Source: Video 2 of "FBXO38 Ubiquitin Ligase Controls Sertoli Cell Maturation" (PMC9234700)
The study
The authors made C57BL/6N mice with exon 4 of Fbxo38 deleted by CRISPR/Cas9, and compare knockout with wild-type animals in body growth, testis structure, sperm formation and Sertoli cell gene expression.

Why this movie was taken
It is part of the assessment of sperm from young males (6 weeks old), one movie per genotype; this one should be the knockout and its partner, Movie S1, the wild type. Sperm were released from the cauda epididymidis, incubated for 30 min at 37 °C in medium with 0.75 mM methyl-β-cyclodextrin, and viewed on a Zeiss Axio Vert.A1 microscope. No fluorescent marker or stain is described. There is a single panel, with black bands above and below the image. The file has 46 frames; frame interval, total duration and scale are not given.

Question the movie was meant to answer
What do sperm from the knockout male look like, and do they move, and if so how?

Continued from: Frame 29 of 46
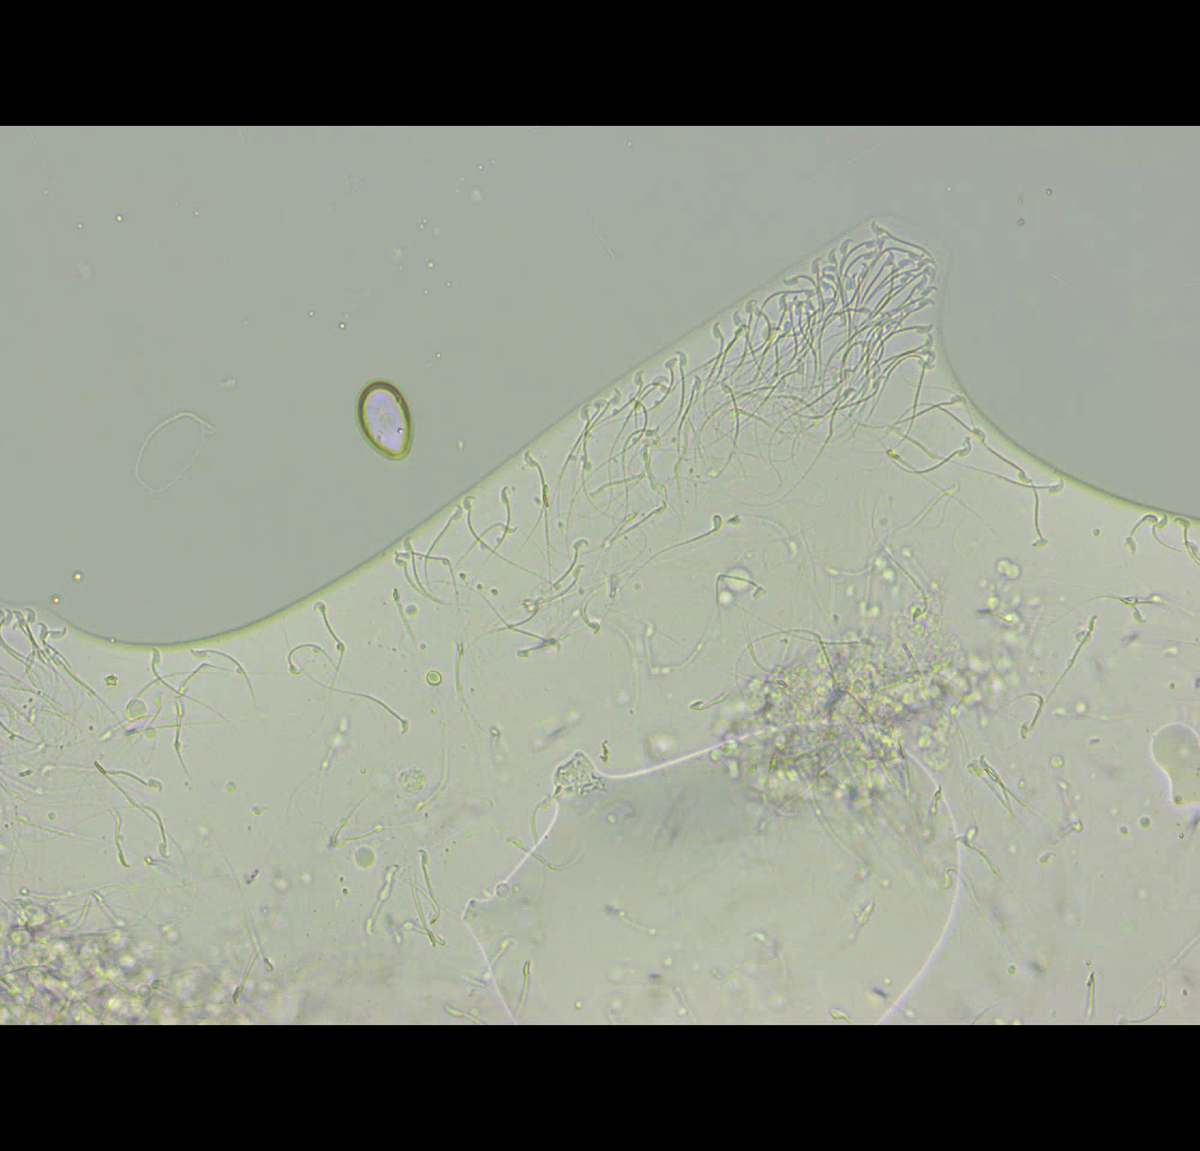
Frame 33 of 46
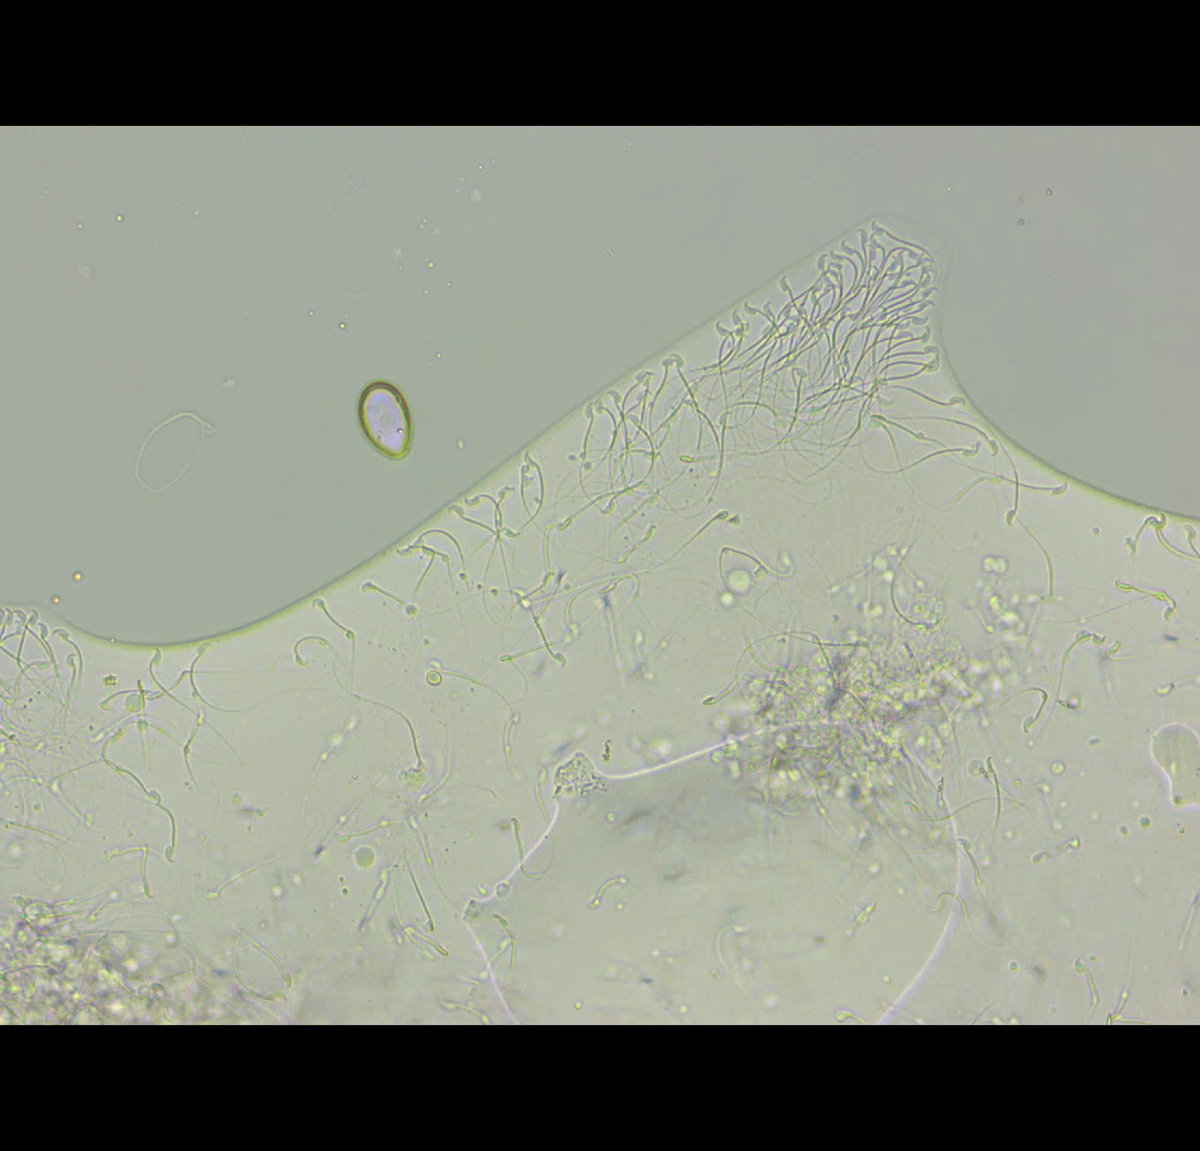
Sperm held near round cells keep bending, and one shows how brief such contacts can be. At the round body below the hairpin-bent cell, a third sperm that was lying against the other two turns away and swims off toward the clump, leaving two behind. Mouse sperm elsewhere attach and detach in this way and take new headings as they leave (PMC4354980). Above the clump, the steering sperm curves one way, straightens as its head dips toward the clump, then throws its flagellum into a deep arc of the opposite curvature, its head ending about half a midpiece length farther out. Its motor is working, and what obstructs it is weak.

Farther right, the travelling sperm turns its hooked head downward beside the sperm with the swollen tail, so the two outlines resemble one jointed cell. The angled sperm continues toward the fluid edge, bend first. By contrast, the broad arch over the clump hardly changes, so that cell is stuck or inactive, and the hairpin keeps its bend.

Below the clump, a straight, faint cell curls into an arch with little travel. Heads at the fluid edge remain trapped as their tails regroup.

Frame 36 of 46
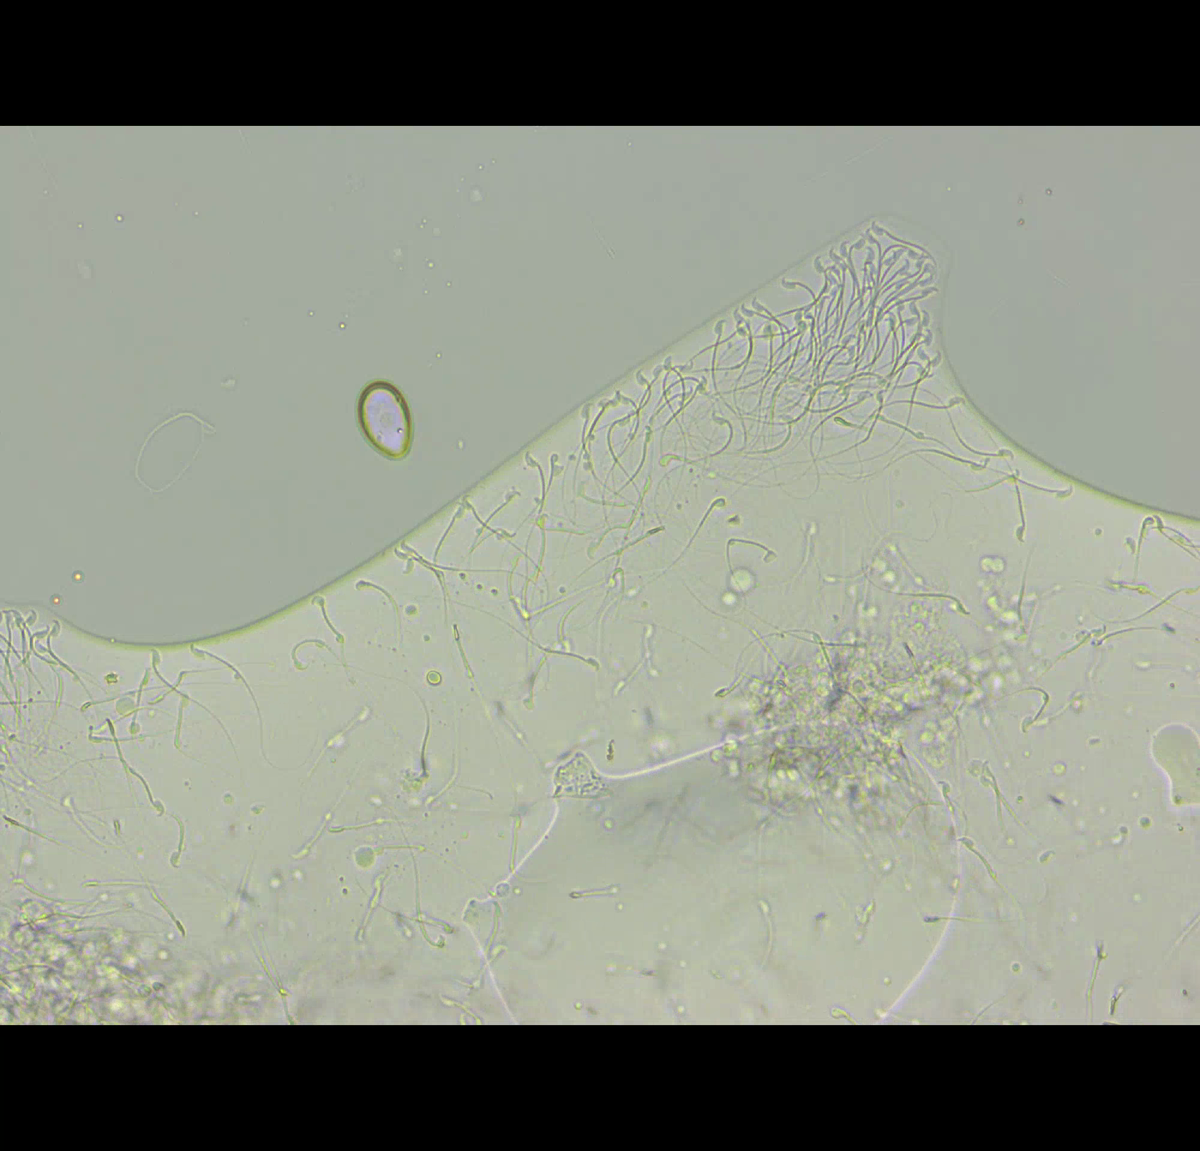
Sperm around the clump are again releasing stored curvature, and one gains some ground by it. The steering cell above the clump opens its deep arc stepwise, until the flagellum is almost straight and its head sits about half a midpiece length farther out among the round bodies. Any hold on it is therefore loose, which favours obstruction over firm attachment. Farther right, the travelling sperm swings its head from pointing down to outward and slides past the cell with the swollen tail, heading out of the field; its whole journey past a stationary sperm and this one shows sustained forward swimming.

Below the clump, a curved cell straightens into a short rod, and a hooked cell near the pale curved boundary turns slim with little displacement, probably by rolling. Nearer the fluid edge, a flagellum beside a small round body swings away and leaves the body behind, another transient contact. The broad arch stays unchanged, and the hairpin only tilts slightly. At the peak, many tails shift together to a steeper angle behind trapped heads, more support for crowding or fluid coupling, though not proof of synchrony.

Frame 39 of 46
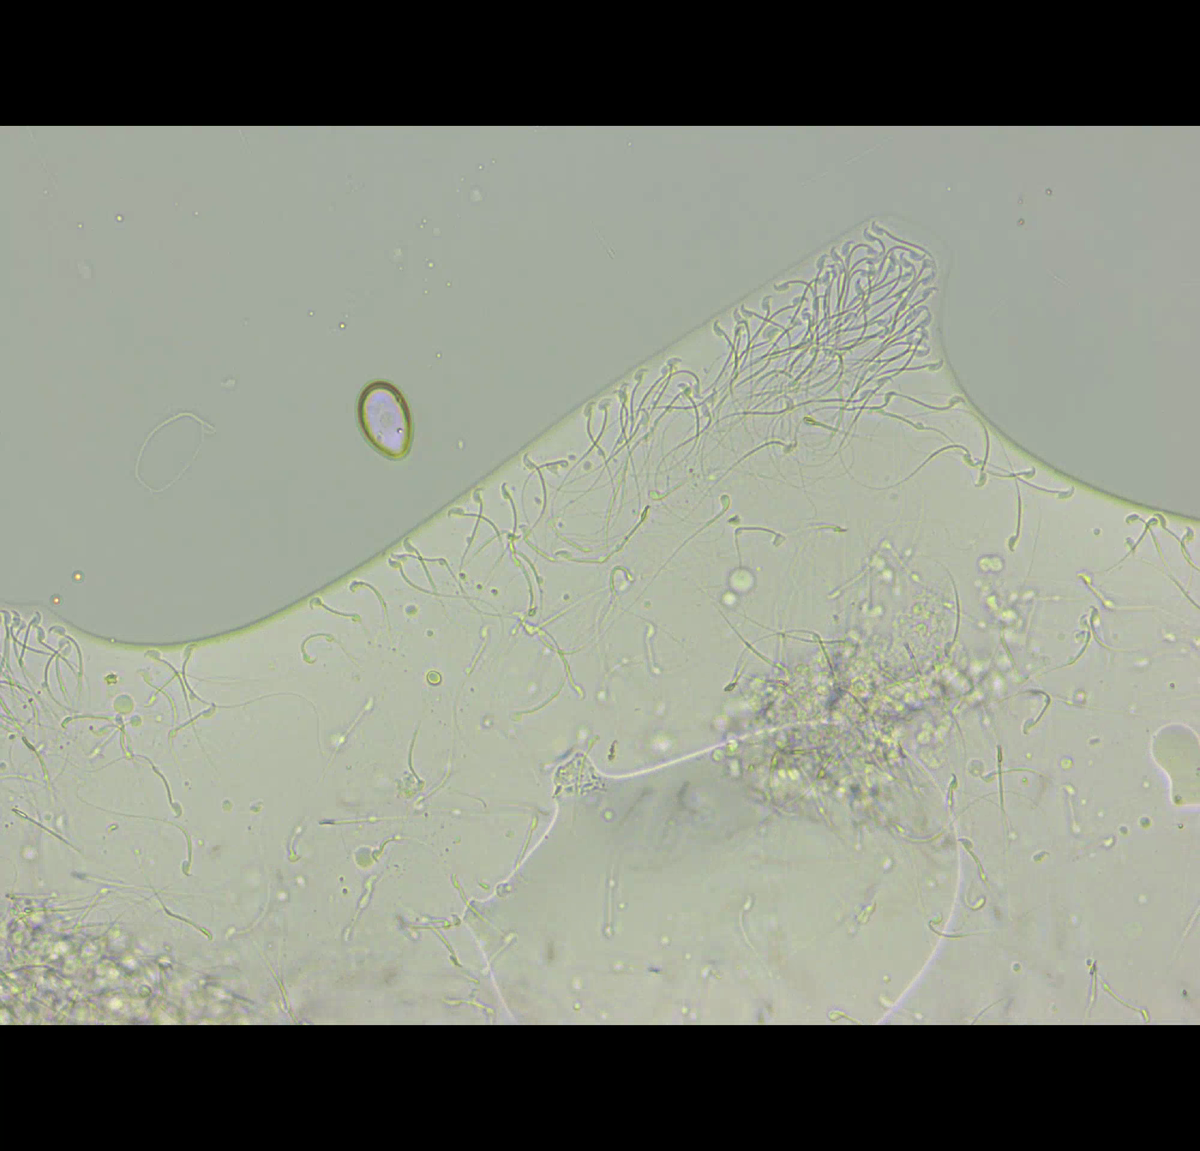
The sperm still redirect their heads near obstacles. The steering cell above the clump holds an outward line briefly, then its front curls down; its flagellum swings into an upright arc with the head pointing back at the clump, moving it toward the clump margin and giving back part of its recent outward gain. Farther up, the angled sperm swings its front limb sideways and makes a small further advance toward the fluid edge. Its angle changes but its corner does not open, so the bend persists while the flagellum works.

Right of the clump, the two sperm at the round body separate more clearly: one keeps its head at the body with its flagellum arched away, while the other stands upright across it. The first is probably attached; the second seems free to leave.

A slim sperm by the pale curved boundary regains its hook, again fitting rolling. The hairpin and broad arch persist. At the peak, tails swing together to a shallower slant behind packed heads, opposite to the last shift, which fits mechanical coupling between crowded flagella without showing a shared rhythm.

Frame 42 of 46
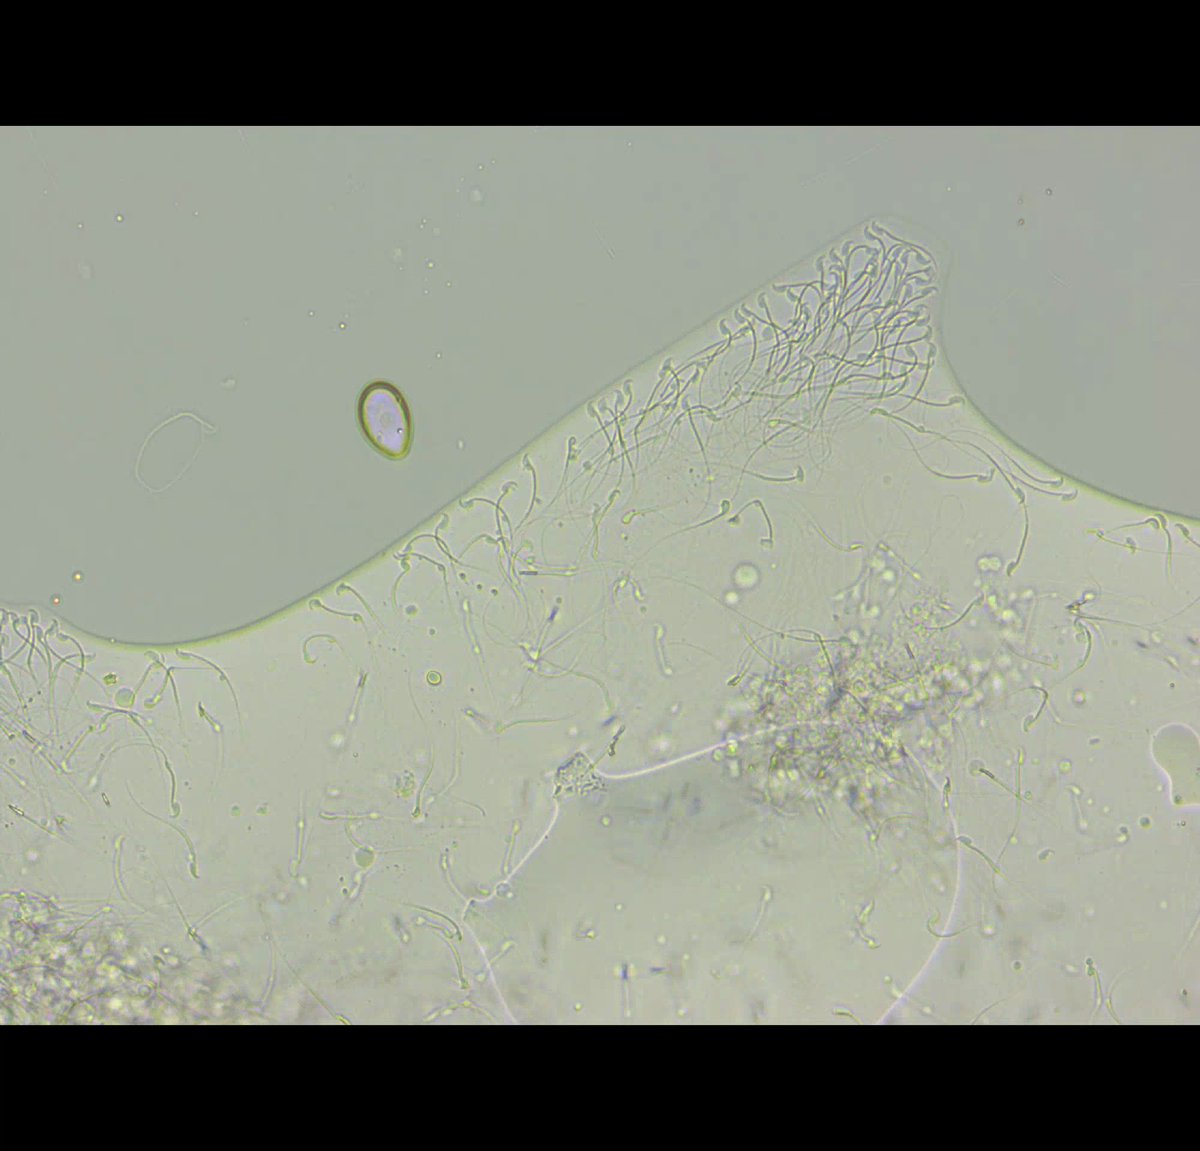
Sperm near the clump keep redirecting themselves by reversing their flagellar bends. The steering cell first throws its upright arc into the opposite curvature with the head still pointing at the clump, then forms a shallow bowl as the head swings sideways and finally outward. That more than makes up the ground lost in its last inward turn: its head is now farther along the clump than before it. Its alternating turns waste effort but do not cancel its travel. Farther up, the angled sperm folds more tightly as its head tips down, and its corner moves most of a midpiece length on toward the fluid edge, so tightening accompanies its bend-first progress.

Right of the clump, the sperm whose head touches the round body swings its flagellum from level to diagonal while the upright sperm crossing it bows separately and stands a little farther off. The contact still holds one of them.

The hairpin and the broad arch persist. Along the far side of the peak, several tails come to lie along the boundary while heads remain against it, as expected for swimmers guided by an edge, though crowding could also align them.

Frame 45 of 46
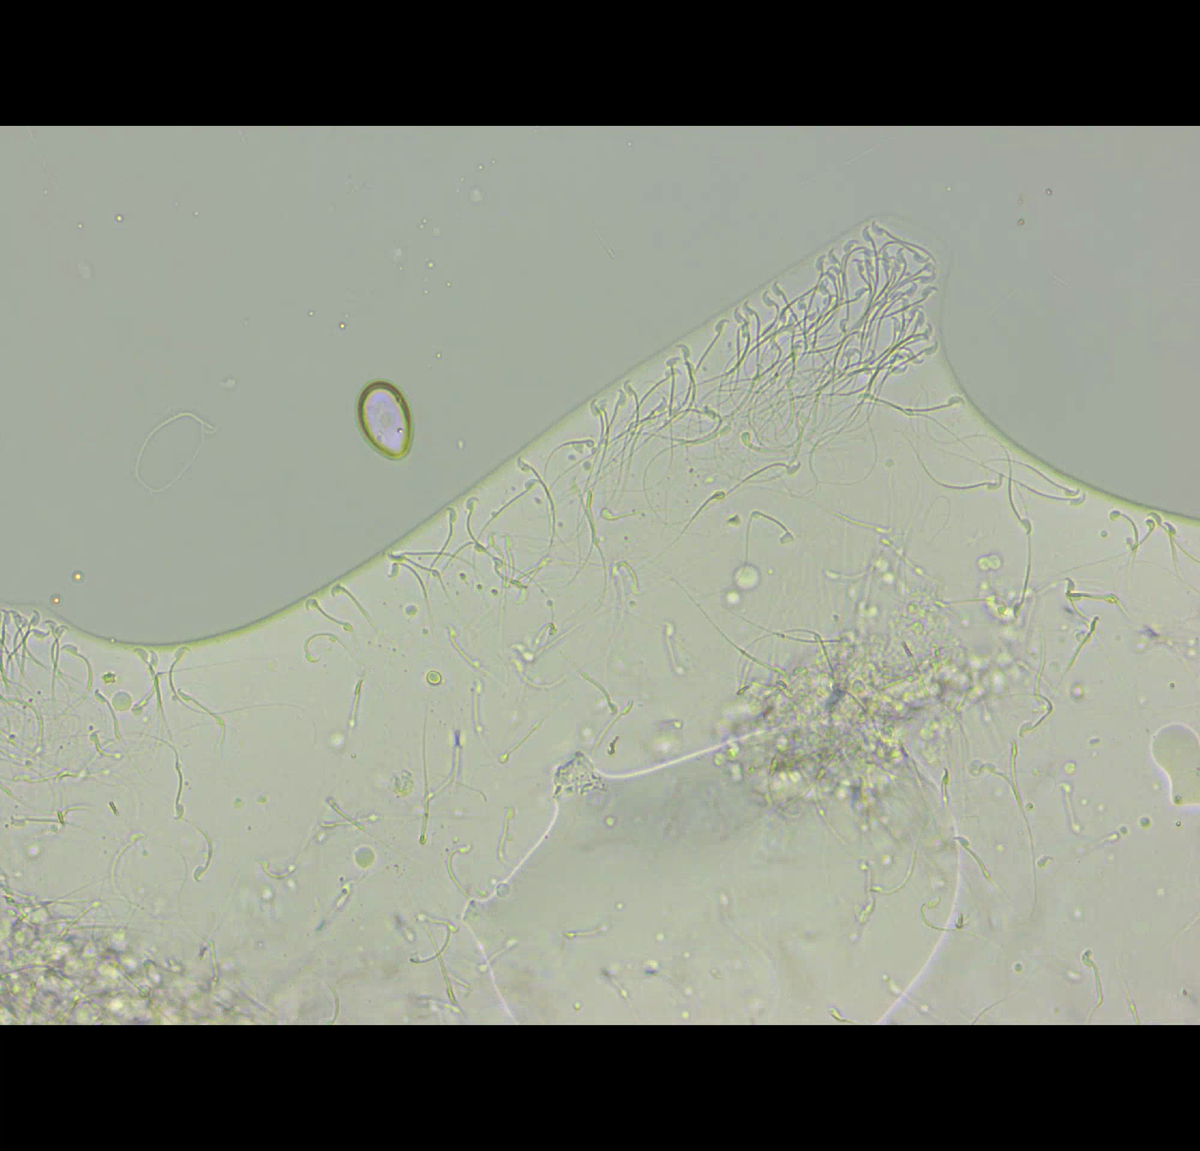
The sperm are still beating in full cycles, and the steering cell above the clump again turns a stored bend into a gain. Its shallow bowl straightens and its head pushes in among the bright round bodies beyond, about half a midpiece length on, so what blocks it is loose. Farther up, the angled sperm opens its angle a little, its front swinging outward while its rear limb points back to the large round body, but the corner itself stays. Its angle therefore oscillates about a persistent bend rather than belonging to an ordinary beat.

Farther right, the sperm with the swollen tail is still there, its swelling distinct where it is in focus, while another with a hooked front now lies beside it. The swelling is thus a lasting part of one cell, which keeps the droplet reading likely.

At the round body, one sperm stays attached by its head as the upright one moves away from it. The broad arch and the hairpin persist, though the hairpin's midpiece tips further toward the clump. At the peak, tails regroup behind trapped heads. The sample is clearly motile but not uniformly so.

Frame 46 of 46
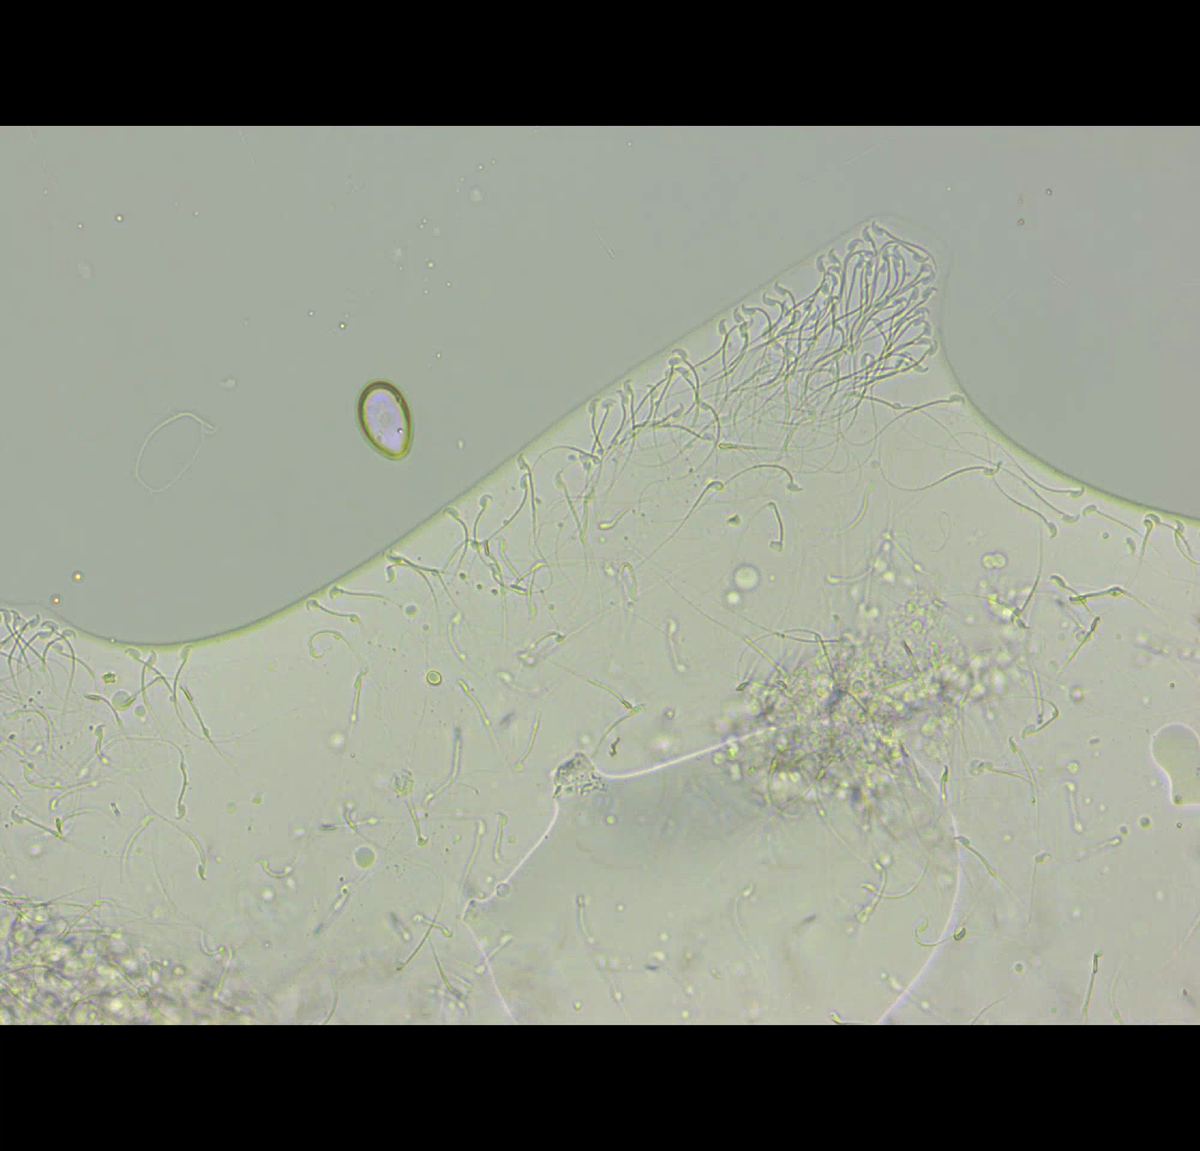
The sperm end with flagella still cycling, some thrust spent on turning or rolling and some on travel. The angled sperm farther above the clump folds tighter again, its front swinging from outward to almost straight down about the same corner, so its angle oscillates while the bend remains. Near the pale curved boundary, a slim head shows its broader, hooked face with little displacement, fitting rolling.

Farther right, the sperm with the swollen tail and its hooked neighbour lie clearly apart, and the swelling stays with the first, probably as a retained droplet. At the round body, one sperm's flagellum straightens to nearly level with its head still in contact, while the upright sperm bows separately and has moved off. The broad arch persists; the hairpin keeps its bend but tips a little more. At the peak, tails become more parallel behind trapped heads, while beyond it one head seems to shift slightly along the boundary.

Hooked, actively beating sperm are therefore present, alongside persistently bent ones, at least one of which swims. This movie alone cannot show whether their proportion, beat frequency or fertility differs from wild type.

